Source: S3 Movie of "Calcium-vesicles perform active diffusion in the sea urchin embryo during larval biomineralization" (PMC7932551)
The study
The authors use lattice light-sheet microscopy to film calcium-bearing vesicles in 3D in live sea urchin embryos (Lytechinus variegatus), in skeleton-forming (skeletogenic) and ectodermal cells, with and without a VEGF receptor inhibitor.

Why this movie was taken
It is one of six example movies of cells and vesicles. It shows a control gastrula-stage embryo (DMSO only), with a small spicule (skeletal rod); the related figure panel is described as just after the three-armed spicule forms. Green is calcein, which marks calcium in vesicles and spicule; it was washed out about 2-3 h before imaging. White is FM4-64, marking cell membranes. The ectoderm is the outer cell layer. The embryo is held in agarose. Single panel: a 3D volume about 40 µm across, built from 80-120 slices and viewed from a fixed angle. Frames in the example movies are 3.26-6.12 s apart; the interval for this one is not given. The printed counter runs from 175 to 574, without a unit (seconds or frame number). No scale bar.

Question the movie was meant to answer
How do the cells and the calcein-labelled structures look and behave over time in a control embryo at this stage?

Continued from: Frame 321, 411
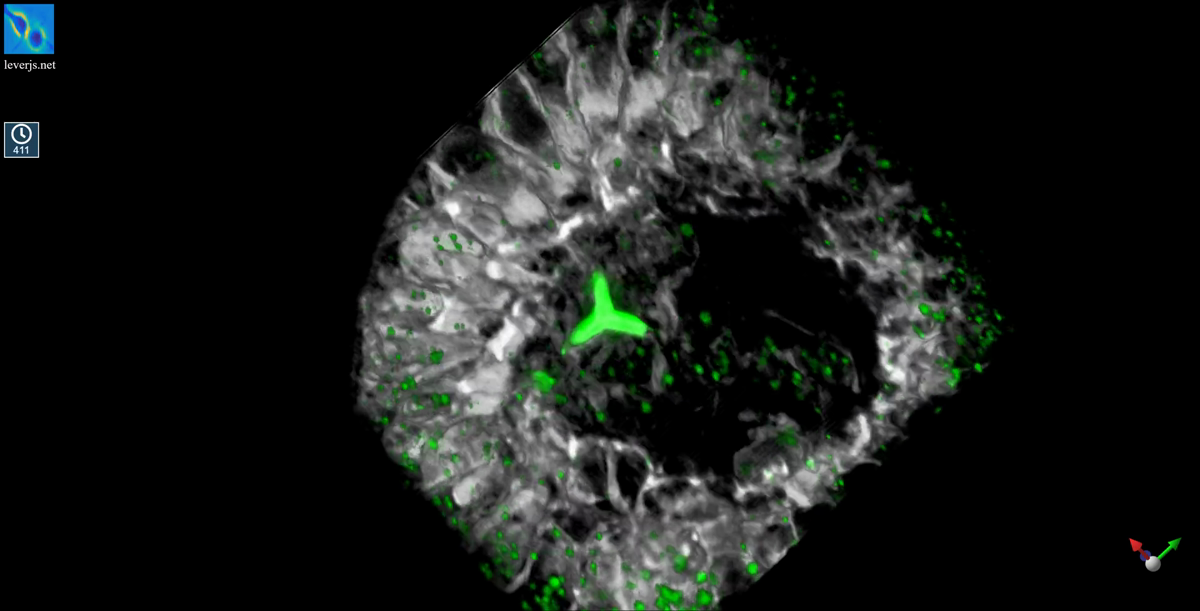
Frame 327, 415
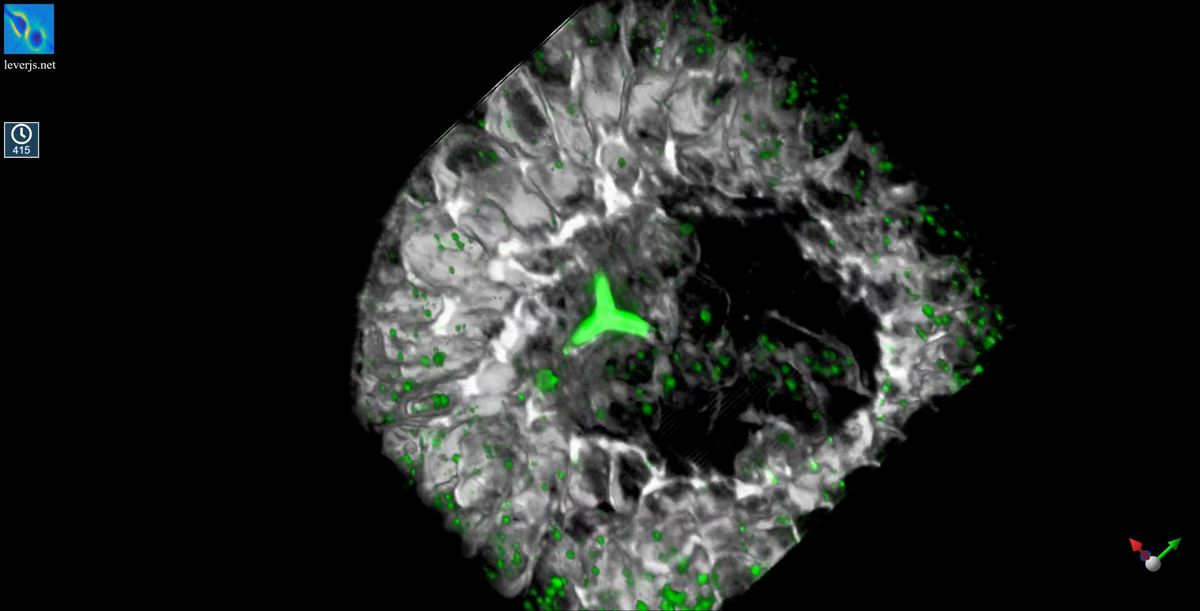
The skeletogenic network is still intact, so the dimming at 411 was not a loss of membrane. As FM4-64 signal recovers unevenly across the whole embryo, the rounded cell beside the spicule regains its curved edge around the same prominent vesicle, and the straight process above the strand returns at its old angle, with a slight thickening where its node was. Cells could hardly dismantle and rebuild these structures so exactly in a few counts.

Membrane again surrounds many vesicles beneath the spicule and along the strand, placing much of the scattered calcein inside skeletogenic cell bodies. The vesicles shift only slightly within their groups, consistent with local jostling or tethering rather than a directed run to the mineral, and the arms keep their length.

The fine branched process below the strand, probably a filopodium, is back in the same place as before the dimming. Its return unchanged is further evidence that these contacts outlast the swings in membrane signal.

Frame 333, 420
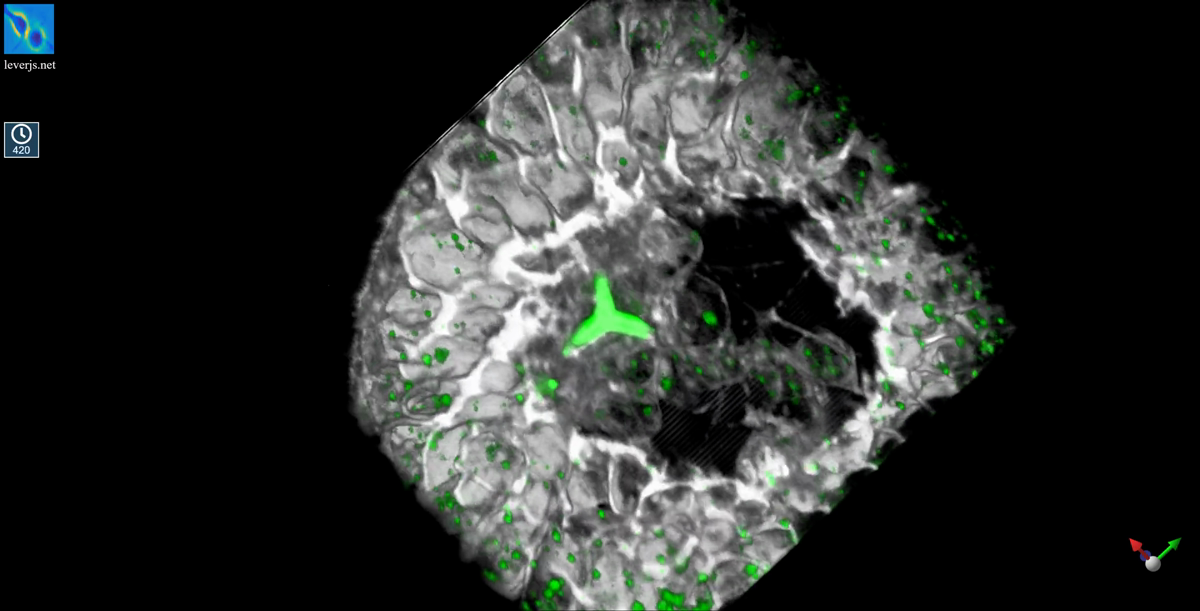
The skeletogenic cells keep their branched contact above the strand through these flickers in signal, and their bodies stay put. When FM4-64 is bright at 416, the straight process ends in a small node with a faint, beaded thread running on toward the far ectoderm. The thread is lost to view in the dip at 416–417 and shows again from 418, and by 419–420 the node is plain, with threads leading to the ectoderm and back toward the strand. The node may broaden slightly, as a filopodial branch point would if more membrane spread into it, but most of its coming and going follows the membrane signal rather than rebuilding.

The rounded cell beside the spicule keeps its prominent vesicle. Across the embryo, many vesicles stand out when FM4-64 dips at 416–418 and fewer when it recovers, a reversal too quick and widespread for calcium release and reuptake, so probably a display effect. The arms do not lengthen, and no vesicle visibly enters the mineral.

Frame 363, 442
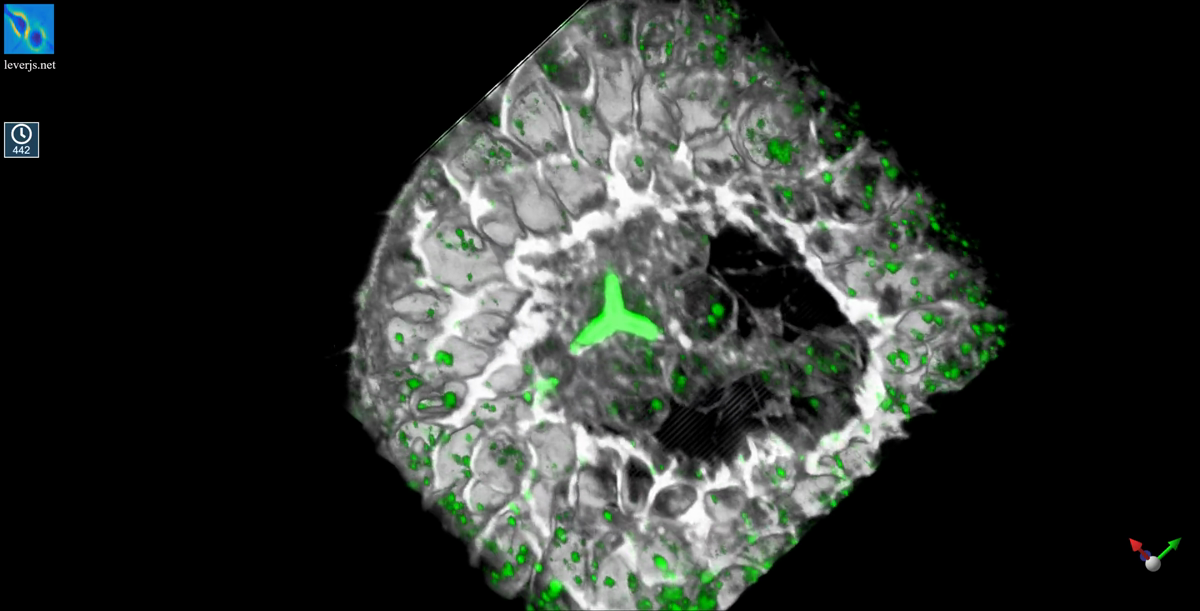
The rounded skeletogenic cell beside the spicule now shows that its calcein store is not one fixed body. Its prominent vesicle is compact until about 434, elongates at 438, and by 442 is two touching spots still inside the same membrane. This could be fission, but two vesicles that had overlapped in this view and then moved apart would look the same. Neither spot heads visibly into the mineral.

Above the strand, the branched contact persists and broadens. The node is star-shaped at 423, has a faint veil beneath it by 431, and by 442 is a web with several arms, suggesting actin-supported membrane spreading between filopodia. Threads across the cavity to the ectoderm also endure throughout, favouring lasting contacts over brief probes.

More vesicles appear in the ectoderm on the far side of the cavity from 438 as cell outlines there change, so the shifting view is likelier than new uptake. The arms do not measurably lengthen.

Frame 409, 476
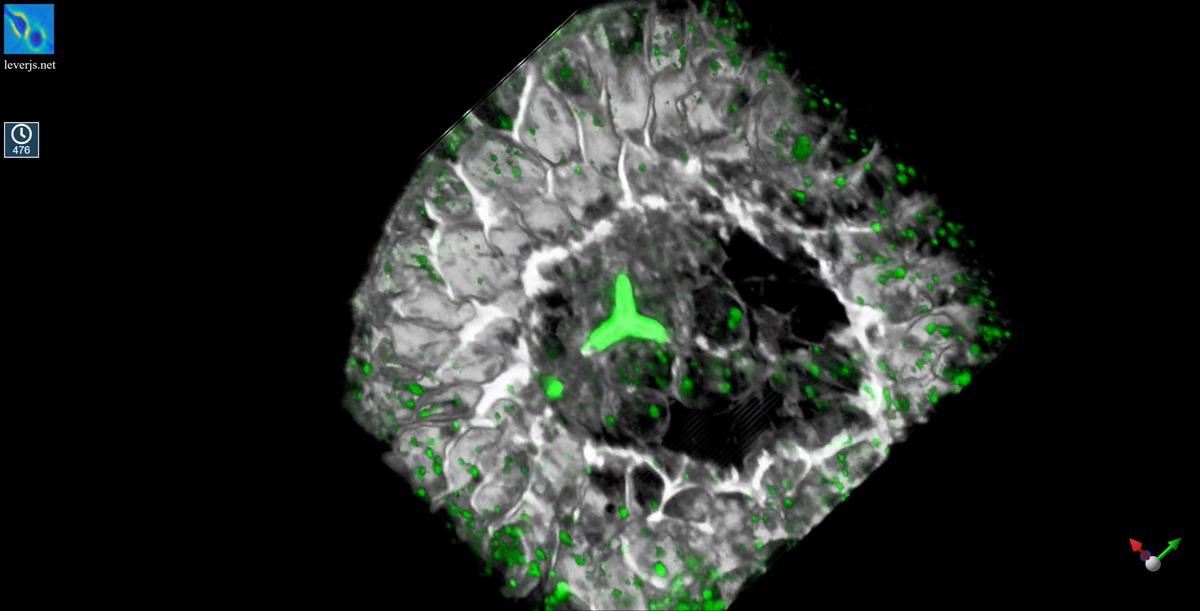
The skeletogenic cells beneath the spicule now resolve into separate rounded bodies, each holding its own group of vesicles. From about 465 a curved edge encloses many small calcein spots just under one arm, and by 476 several such outlines abut. The cells may be rounding up, but ectodermal outlines and the cavity border change too, so the embryo's continued shift probably exposes them.

In the rounded cell beside the spicule, the two spots seen at 442 stay together, at times merging into one elongated shape. They look like tethered or overlapping vesicles, and completed fission is not supported.

The filopodial web above the strand keeps its threads to the far ectoderm until about 470; their weakening at 476 accompanies membrane dimming and need not be retraction.

Near the wall, the separate calcein deposit sharpens from an irregular, granular patch into a compact, bright body from about 459. It has kept much the same position relative to the spicule's nearest arm each time it has been visible, so it is very probably the same deposit brought more fully into view, rather than new mineral. The spicule's arms do not measurably lengthen.

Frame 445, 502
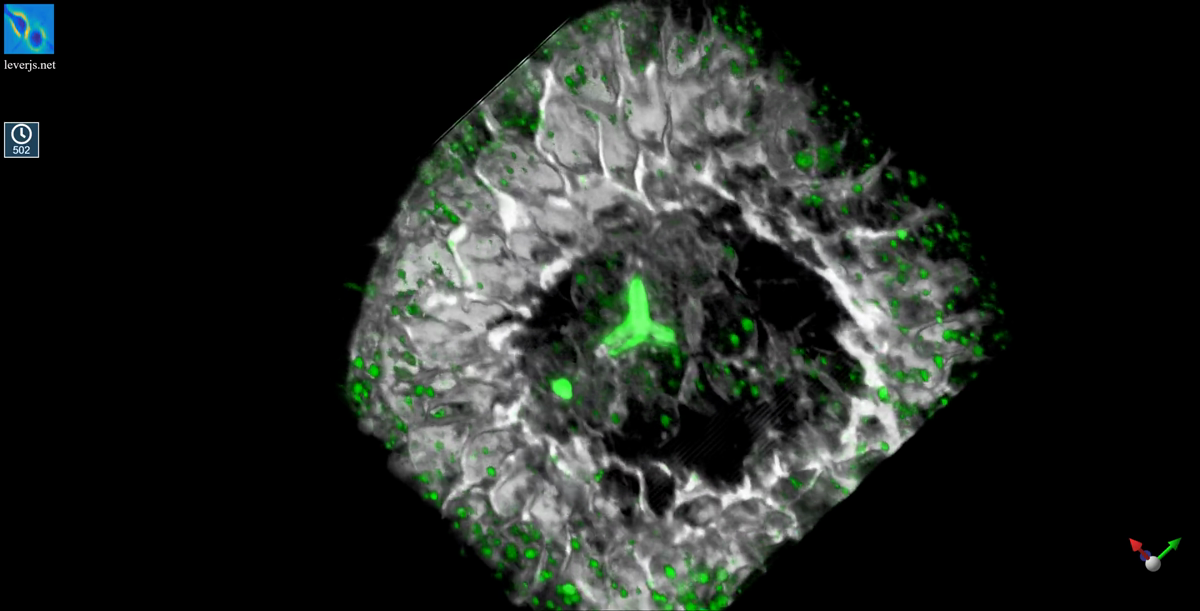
The embryo rolls further within its agarose, carrying spicule and cells with it. Since about 350 the spicule and the ectoderm nearest it have moved together by more than half the spicule's arm span, while the embryo's outer outline has hardly moved, which fits rolling better than sliding. The two lower spicule arms look shorter and thinner by 498–502 while the upper arm keeps its length; this accompanies changing ectodermal outlines and a dark gap opening between skeletogenic cluster and wall, so tilting or partial exit from view is likelier than dissolution. The compact calcein body stays bright.

Inside the rounded cell beside the spicule, the paired vesicles touch until about 489, then stand clearly apart by 502. The tight tethering I suggested at 476 is therefore less likely, though rotation could also separate overlapping vesicles, and fission remains unproven. A row of small vesicles appears just below one arm tip around 493–498, close enough to be a delivery site, but none visibly enters the mineral.

Membrane persists at the opposite lower arm tip, perhaps sheath or an attached process. Filopodial threads to the far ectoderm remain visible at 489–498, so their weakening at 476 was not retraction.

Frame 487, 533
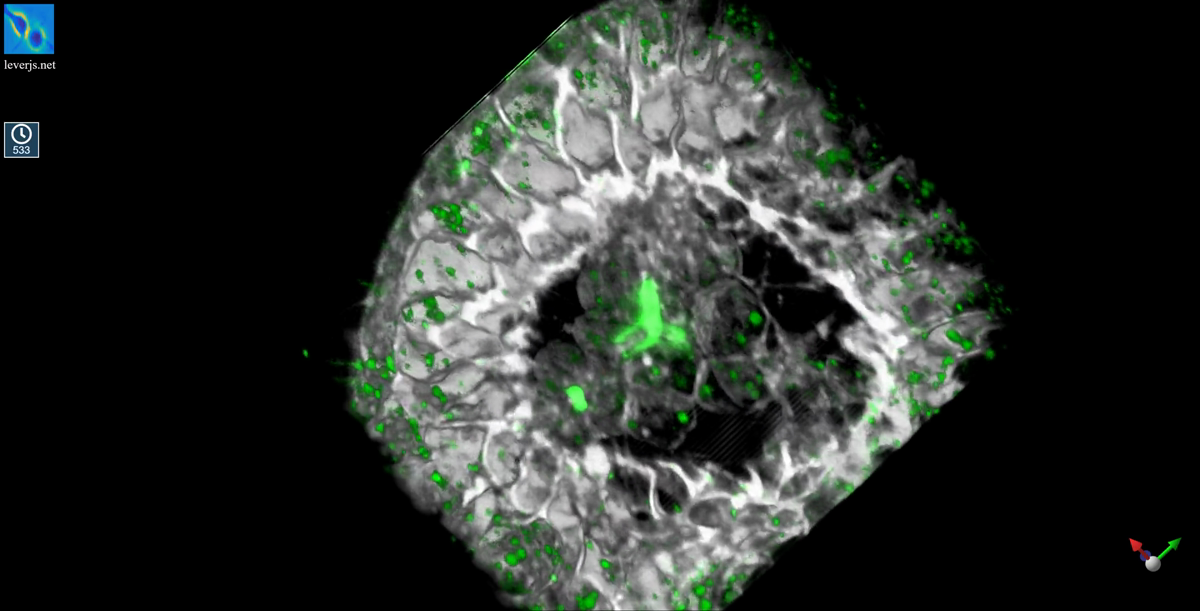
The skeletogenic cells rebuild, or bring back into view, their branched contact across the cavity. Faint threads beside the rounded cell gather at a node by about 518. By 533 a smooth process curves along that cell's edge and forks toward the far ectoderm, probably an actin-supported filopodial junction under tension. Neighbouring cells gain clear curved outlines too, so changing view or signal may contribute.

The rounded cell's paired vesicles approach each other until about 523, when they nearly touch, then part again; by 533 a larger and a smaller vesicle are clearly separate. They are therefore two distinct stores that jostle within one cell, and no fusion takes place here. Vesicle calcein across the embryo looks weak near 505 and strengthens by about 515, too widely for local release.

Above the spicule, the cell mass is again speckled with small FM4-64 spots, as it was at times earlier, and another lies below an arm by 528. These may be endocytosed membrane, though they do not carry obvious calcein. Membrane at the lower arm tip fades after 518, so it was not a stable sheath. The lower arms look fuller at 507–518, then ragged, supporting tilt over dissolution at 502; no growth or delivery is visible.

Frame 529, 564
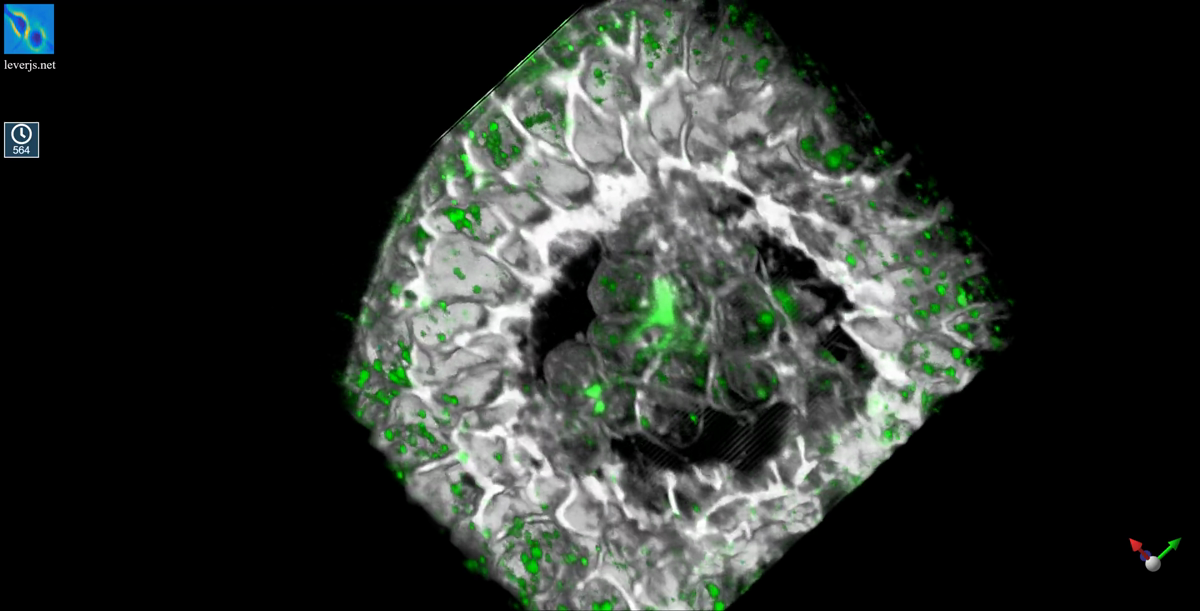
The skeletogenic cells keep their calcein stores while the embryo rolls further, exposing different cells and parts of the spicule. From about 543 one lower arm becomes faint and the other looks curved. By 564 both are diffuse and the upper arm is shorter too. Cell outlines and the wall change alongside, so tilt or loss from view remains likelier than dissolution.

The compact calcein body near the wall, elongated at 533, pinches into two touching lobes by about 540 and stays that way, beside or within a skeletogenic cell whose smooth, rounded edge clears by 564. It keeps its place relative to the spicule, so this is probably one deposit turning to show two mineral granules or large vesicles, rather than a second body arriving.

Across the cavity, the fork's threads fade by 548. A curved membrane then appears there, with an elongated calcein patch beside it by 559–564, probably a vesicle-bearing cell or process entering view. In the neighbouring rounded cell the larger vesicle stays bright while its smaller companion, still separate at 549, dims to a faint patch by 564. It fades at a distance from the larger one, which points to movement out of view rather than fusion. No delivery is visible.

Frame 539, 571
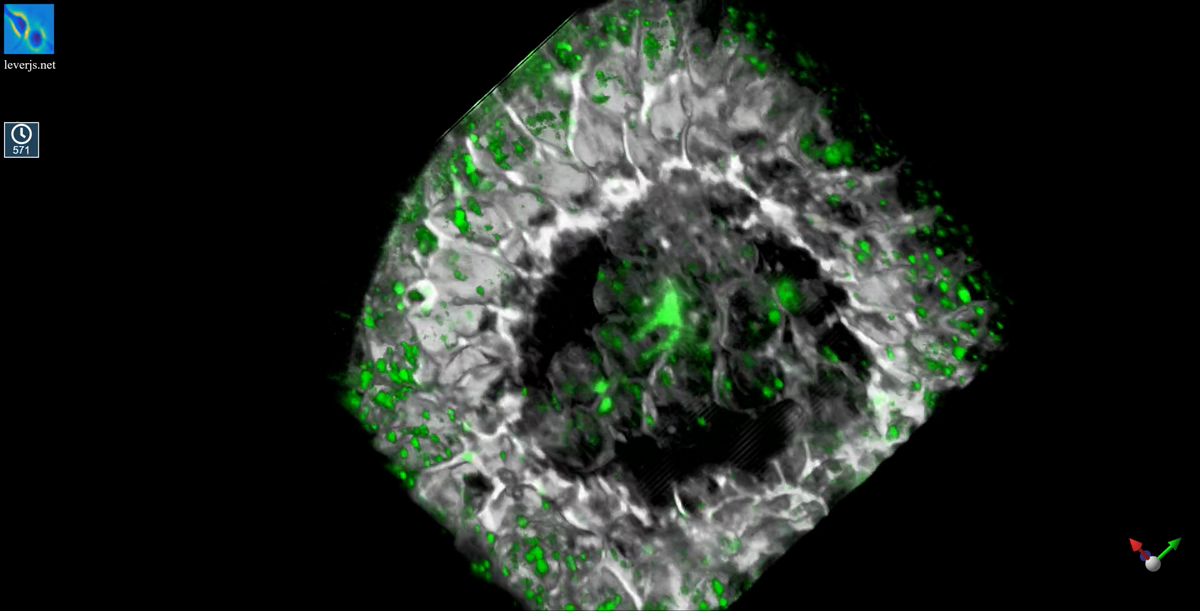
The spicule keeps its three-armed form. Its two lower arms, diffuse at 564, sharpen from about 568 into a clear fork by 571, while the upper arm narrows to a point. FM4-64 dims across the embryo over the same counts, and calcein stands out everywhere as it does so. Mineral could hardly dissolve and rebuild in so few counts, so lifting of overlying membrane signal, with some change in tilt, best explains the recovery, and the arms show no net growth.

The skeletogenic cells change neighbours in view at the same time. The rounded cell beneath the spicule loses its cavity-facing edge by about 568–571 although its small vesicle remains, and another cell outline enclosing vesicles emerges below the two-lobed calcein body. The widespread dimming makes retraction hard to separate from lost signal or view.

In the lower cell across the cavity, one vesicle at 564–566 shows as two adjacent spots again from about 567. Because two spots were already visible there shortly before, at about 561, this is overlap and separation of neighbouring vesicles rather than a new fission. In the cell above it, the bright vesicle keeps a faint companion nearby, and the elongated patch beside that becomes rounder. None visibly enters the mineral.

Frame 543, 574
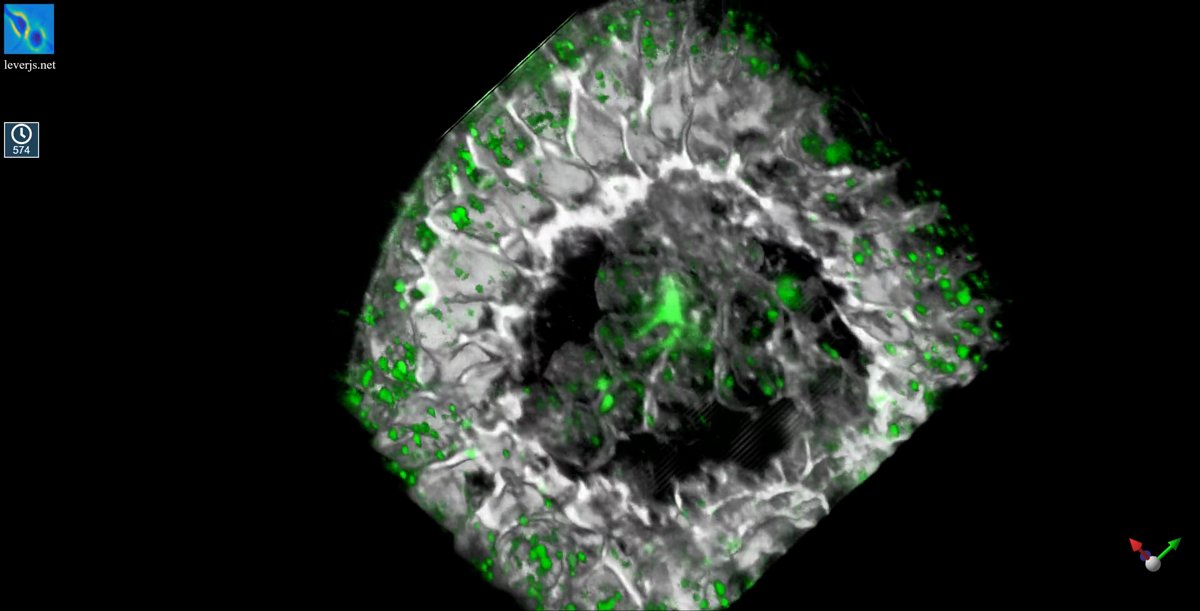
The skeletogenic cells and their spicule change little in these last counts. The fork that sharpened at 571 persists, its lower arms slightly softer as FM4-64 partly recovers, so the three-armed form is intact. The small vesicle left beneath the spicule fades almost completely by 573–574, after its cell's edge had already gone. The whole cell is therefore probably leaving the view, rather than retracting or emptying its calcium, though the rising membrane signal may also hide it.

The ectoderm's cavity-facing membrane nearest the spicule becomes a broader, more continuous band by 573–574, as expected from the embryo's roll and the returning signal rather than new building. The two-lobed calcein body stays paired, and the two spots in the lower cell across the cavity remain adjacent, leaving fission unproven.

Over the whole movie, this control embryo shows active skeletogenic cell surfaces and mostly local vesicle rearrangement. No vesicle is seen delivering to the spicule, which shows no measurable growth; slow addition or small transfers could still escape this view.

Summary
Sea urchin skeletogenic cells fuse through filopodia into a syncytium, concentrate calcium as amorphous carbonate in vesicles, and secrete it into a spicule compartment (known from other work: PMC10994658, PMC8903837). In this control embryo, those cells surround a three-armed spicule within the blastocoel, with a separate calcein deposit beside it, and calcein vesicles occupy both them and the ectoderm. The cells remodel continuously: a process bridges to the ectoderm by about 204; one cell extends a calcein-poor lobe (262–296), retracts it by about 321 and ruffles again from 356. Strand cells round up by 348, press together at 366–375 and separate by 384. Fine threads, probably filopodia, are present from the start and more extensive from about 384, and a node among them broadens into a web by 442. Vesicles mostly rearrange locally; two in one cell, first resolved at 442, are clearly separate by 502 and still so at 533. After a brief lurch near 280, the embryo rolls steadily from about 350: spicule and nearest ectoderm move together by about one spicule span by the end, while the outer outline stays put. The spicule's late blurring is better explained by this roll than by dissolution. When FM4-64 brightens, calcein looks weaker, and when it dims, as at 411 and 571, calcein stands out; these swings are display, not release or uptake.

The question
The movie answers this partly. Skeletogenic cells are clearly active: they round up, spread, ruffle and exchange contacts (compare 175, 348 and 476). Vesicles that could be followed for at least ten volumes moved, net, only about 5–7% of the spicule's arm span, with no bias of skeletogenic-cell vesicles toward the spicule; ectodermal vesicles moved about as far, so the two cell layers do not differ clearly here. Fast or long runs could be missed by such tracking. The spicule keeps its three-armed form from 175 to about 476 without sustained growth; later changes (502–574) are confounded by rolling. No vesicle visibly enters the mineral, but small or slow transfers could be missed. The counter advances once per new image, so it probably counts volumes; at 3.26–6.12 s each, the movie spans about 22–41 minutes, and the lobe lives about 3–6 minutes. Absolute speeds still need a scale, and one control movie cannot show what VEGF signalling contributes.

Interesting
1. Thread-like processes recur across the cavity (from 175, most extensive 384–533) and join at a node that becomes web-like by 442. The node and its main links survive the FM4-64 dips, so they are fairly lasting contacts. They could precede fusion. I am fairly sure they exist, but unsure of fusion. An actin reporter with photoactivatable cytoplasmic dye would test both.

2. One mesenchyme cell with only faint, diffuse calcein repeatedly protrudes and ruffles (254–409). It may be a skeletogenic cell low in calcium stores, or another mesenchyme type. The ruffling is likely real; the identity is a guess. Lineage reporters or skeletogenic-specific antibody staining after imaging would tell.

3. A separate calcein deposit accompanies the spicule. It fades from view at 283, returns by about 311, comes and goes with view and membrane signal, sharpens from 459 and shows two lobes from about 540, always in a similar place beside one arm. I am fairly confident it is one persistent deposit; whether it is extra mineral or large vesicles is unknown. Skeletogenic cells prevented from fusing make small, unconnected elements (PMC8903837), but nothing here reports a fusion failure. Polarised light, which reveals crystalline mineral, with the raw 3D stacks would tell.

